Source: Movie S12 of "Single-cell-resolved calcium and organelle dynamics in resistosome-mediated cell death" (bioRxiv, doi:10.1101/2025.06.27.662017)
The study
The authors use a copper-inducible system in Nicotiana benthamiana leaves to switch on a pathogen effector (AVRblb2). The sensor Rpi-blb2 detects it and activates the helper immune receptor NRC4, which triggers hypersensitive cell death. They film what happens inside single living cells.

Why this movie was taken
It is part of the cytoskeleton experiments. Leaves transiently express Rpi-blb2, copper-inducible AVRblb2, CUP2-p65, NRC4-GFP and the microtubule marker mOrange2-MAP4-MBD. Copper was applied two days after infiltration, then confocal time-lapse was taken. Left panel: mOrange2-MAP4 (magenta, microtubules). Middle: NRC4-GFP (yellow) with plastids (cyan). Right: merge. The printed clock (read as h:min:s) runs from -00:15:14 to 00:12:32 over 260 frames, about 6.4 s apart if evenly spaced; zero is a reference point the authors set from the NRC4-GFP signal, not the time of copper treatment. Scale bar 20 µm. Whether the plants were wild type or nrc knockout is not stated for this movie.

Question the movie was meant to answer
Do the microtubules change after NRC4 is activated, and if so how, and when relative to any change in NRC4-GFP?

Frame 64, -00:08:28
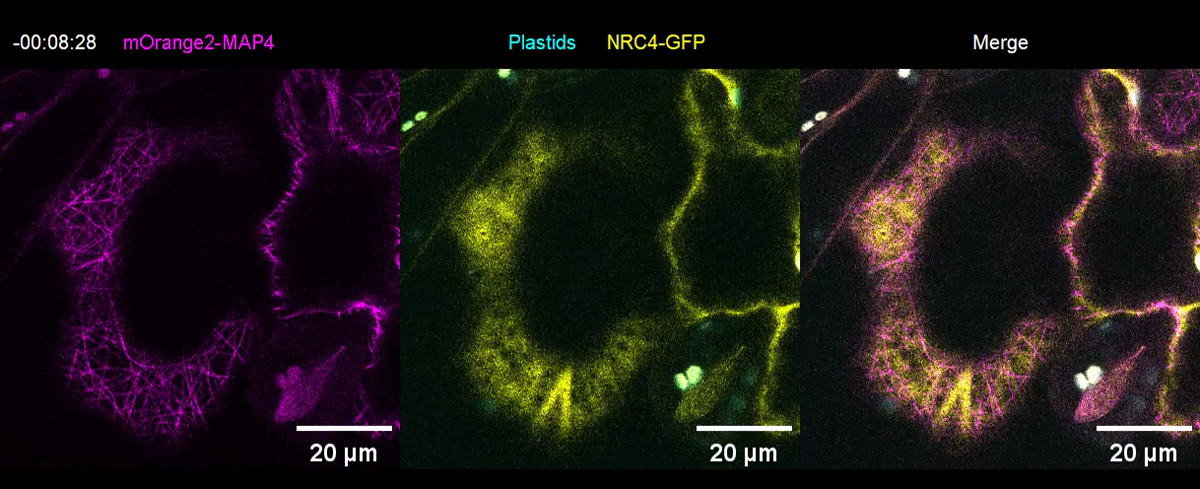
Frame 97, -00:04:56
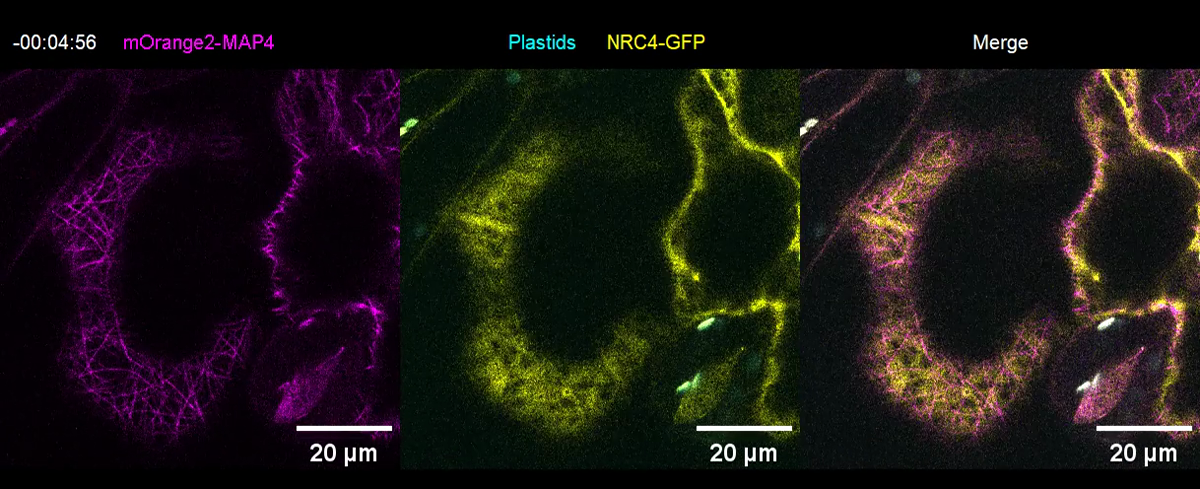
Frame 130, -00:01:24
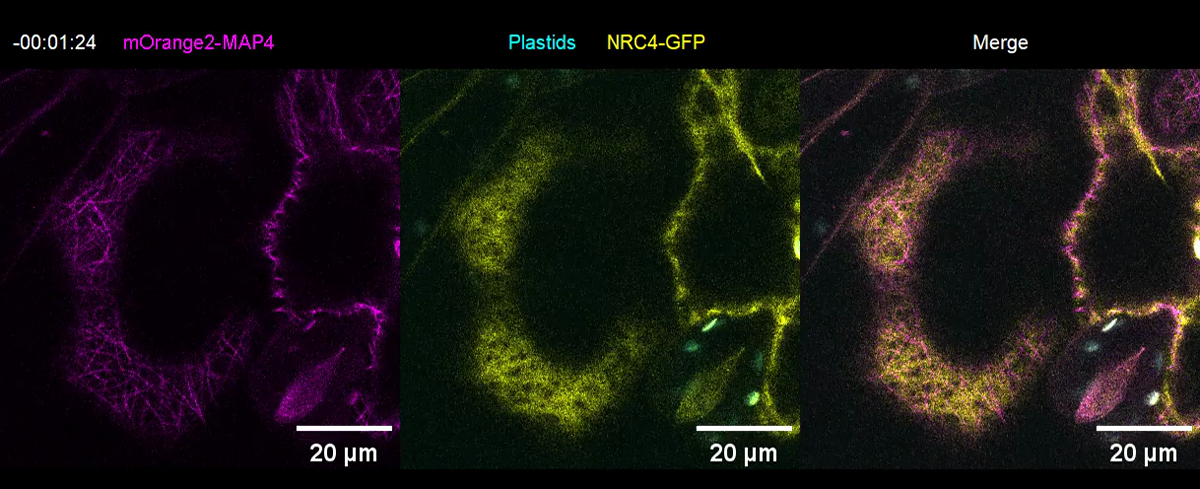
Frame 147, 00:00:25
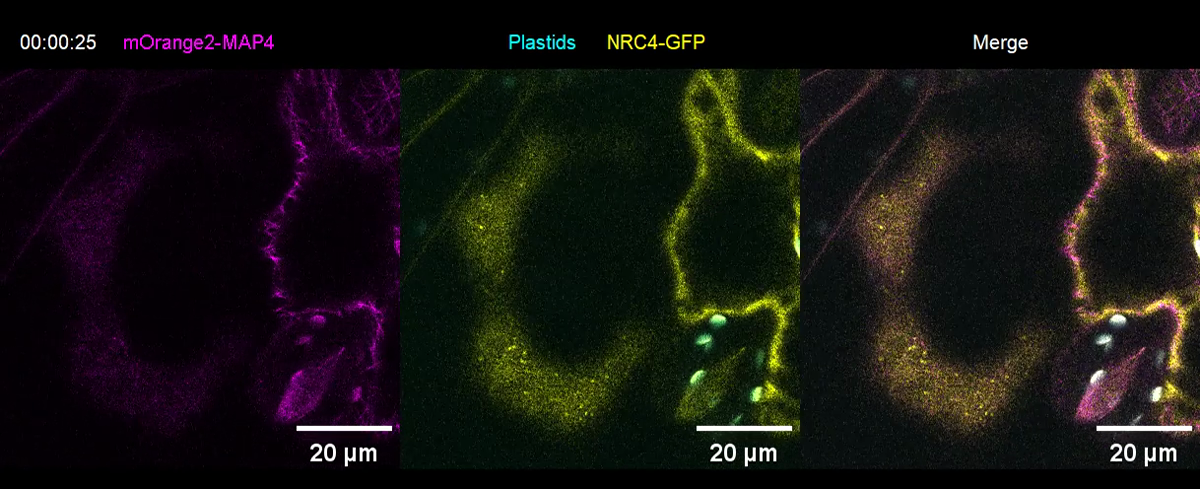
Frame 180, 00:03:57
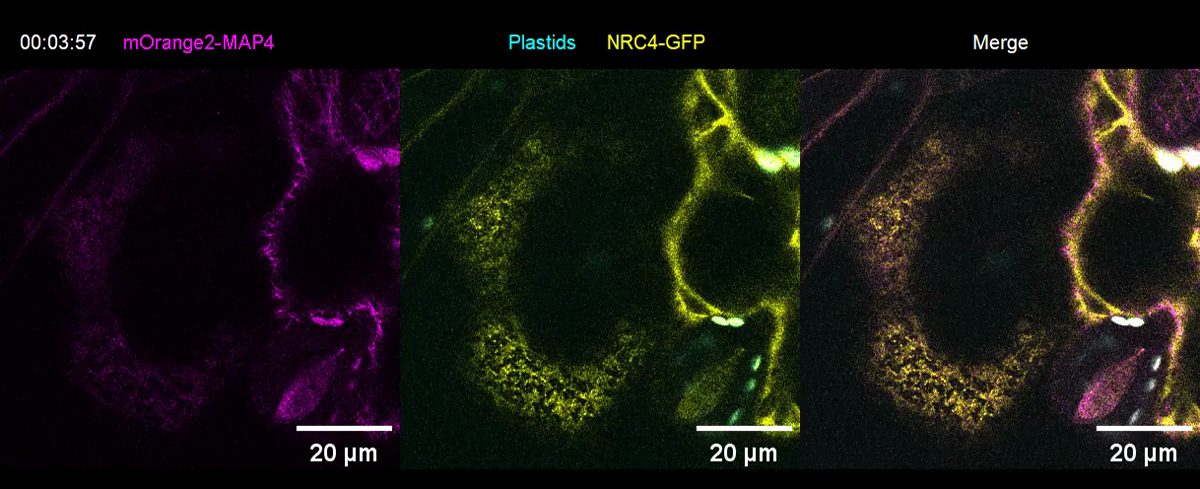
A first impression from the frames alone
The MAP4-labelled cortical array is lost within about a minute, before NRC4 puncta can be seen. Seen: long crossing filaments persist to about -01:24, are weak by -00:58, and are nearly gone by -00:13, when NRC4-GFP is still diffuse. Puncta are distinct by +00:25 (the notes place the first ones at 00:00 to +00:06). The neighbour keeps its MAP4 segments. Inference: microtubule loss is either a very early output of NRC4 channels too few to resolve, or it lies upstream of visible clustering and may permit it. Established: raised calcium can destabilise cortical microtubules in plant cells. MAP4 detachment is not excluded.

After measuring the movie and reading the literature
Microtubule marker array vanishes before immune-receptor spots appear
In both dying leaf cells examined (2 of 2), a fluorescently marked microtubule array faded to half strength about a minute before the immune receptor NRC4 had half gathered into visible spots, an order the source paper already reports.

Cause cannot be tested from these movies: no drug, channel-dead NRC4, tubulin label or joint calcium-microtubule recording is available.

Cortical microtubules lie under the plasma membrane, where activated NRC4 is thought to act as a calcium channel. Does the array go before or after NRC4 gathers into spots?

Before, in 2 of 2 cells. In S12 the crossed MAP4 array fades slowly until about -105 s, then falls to 50% at -44 s and 10% at -9 s. NRC4 spots pass a global threshold at -1 to +6 s and are picked up by site averaging at -13 s. With matched half-times MAP4 leads by 84 s in S12 and 53 s in S13. Locally, MAP4 goes first in 12 of 14 S12 tiles and 11 of 11 S13 tiles; two S12 tiles disagree. In S13 a quarter of the contrast remains when spots are first detected, so the loss is mostly, not wholly, earlier. Spots below about 15% of final contrast would be missed.

Focus and bleaching are poor explanations: neighbours lose 1-24% of contrast against 71%, and the cell's footprint stays. NRC4 mean signal in the cell does fall over the same minute, and there is no z-stack.

'NRC4 still diffuse' needs qualifying. As the array fades, NRC4's streaming strands and dark holes smooth into an even sheet. Streaming arrest and membrane enrichment would explain that, but this is inference.

The best explanation is disassembly downstream of NRC4 and calcium entry already under way. In the two cells plotted with both signals, calcium onset precedes spots by about 8 min and about 160 s, earlier than array loss. The calcium peak precedes spots by 6 min in one but only about 80 s in the other, so whether loss starts before or after the peak is open. Marker detachment is not excluded.

The permissive idea has thin support. Late NRC4 lies on the former array (r 0.36 and 0.27), but local loss times do not predict local spot times.

The paper already reports the order in text and plots this cell in Fig. 5C-D, and its Discussion proposes calcium as a trigger. Two legends say 'following' and 'at the onset'; the pixels side with the Results text. Elicitor-driven microtubule loss is known in grapevine and tobacco cells. What remains new is small: matched lags in two cells. Interest is low.

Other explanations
1) MAP4-MBD leaves intact microtubules, about 0.15. Only the binding domain was imaged; flat gap signal does not decide it because released marker may dilute. 2) Array loss permits NRC4 clustering, about 0.08. For: order 2 of 2; late NRC4 lies on the former array (r 0.36 S13; 0.27 S12; shifted controls within about 0.06). Against: in S12 the overlap is only 0.10 at first puncta, and local MAP4 loss time does not predict local puncta time (rho -0.24, p 0.42, 14 tiles; rho 0.50, p 0.12, 11 tiles); a causal test cannot be run here. 3) Focus or plane shift, about 0.04: patch overlap and neighbours argue against, but the cell's own NRC4 mean does fall and there is no z-stack. 4) Bleaching, about 0.03: slow fading is real, but neighbours lose 1-24% against 71%. 5) Separately, true NRC4 assemblies below detection before array loss: not excluded and expected under the best explanation; detection limit about 15% of final contrast.

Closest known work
Nearest: the source preprint (opened), same cell and same order. PMC8632924 (opened, passages): harpin, a cell-death-related elicitor, eliminates cortical microtubules in grapevine cells carrying a tubulin marker, and taxol protects; differs in about 1 h scale, elicitor trigger, no NLR imaged. PMC12310787 (opened, passages): elicitors disrupt microtubules in tobacco BY-2 and taxol mitigates cis-3-hexenal mortality; no NLR timing. PMC5004006 and PMC4566988: search abstracts only (oryzalin in wheat rust HR; calcium-dependent microtubule depletion zones). Left as new: only the matched lags (84 and 53 s) and the absence of a local timing relation.

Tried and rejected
Puncta skewness as sole clock: insensitive. Gap signal as detachment test: inconclusive. Tile puncta onset in S6 gave 77-115 min or none although puncta are visible at 74 min, so discarded. Post-peak timing of array loss: withdrawn after Fig. S5D. Local coupling of array loss and puncta: not significant in either cell. Two scripts failed: memory in a check (after its S12 results printed), syntax in a check.

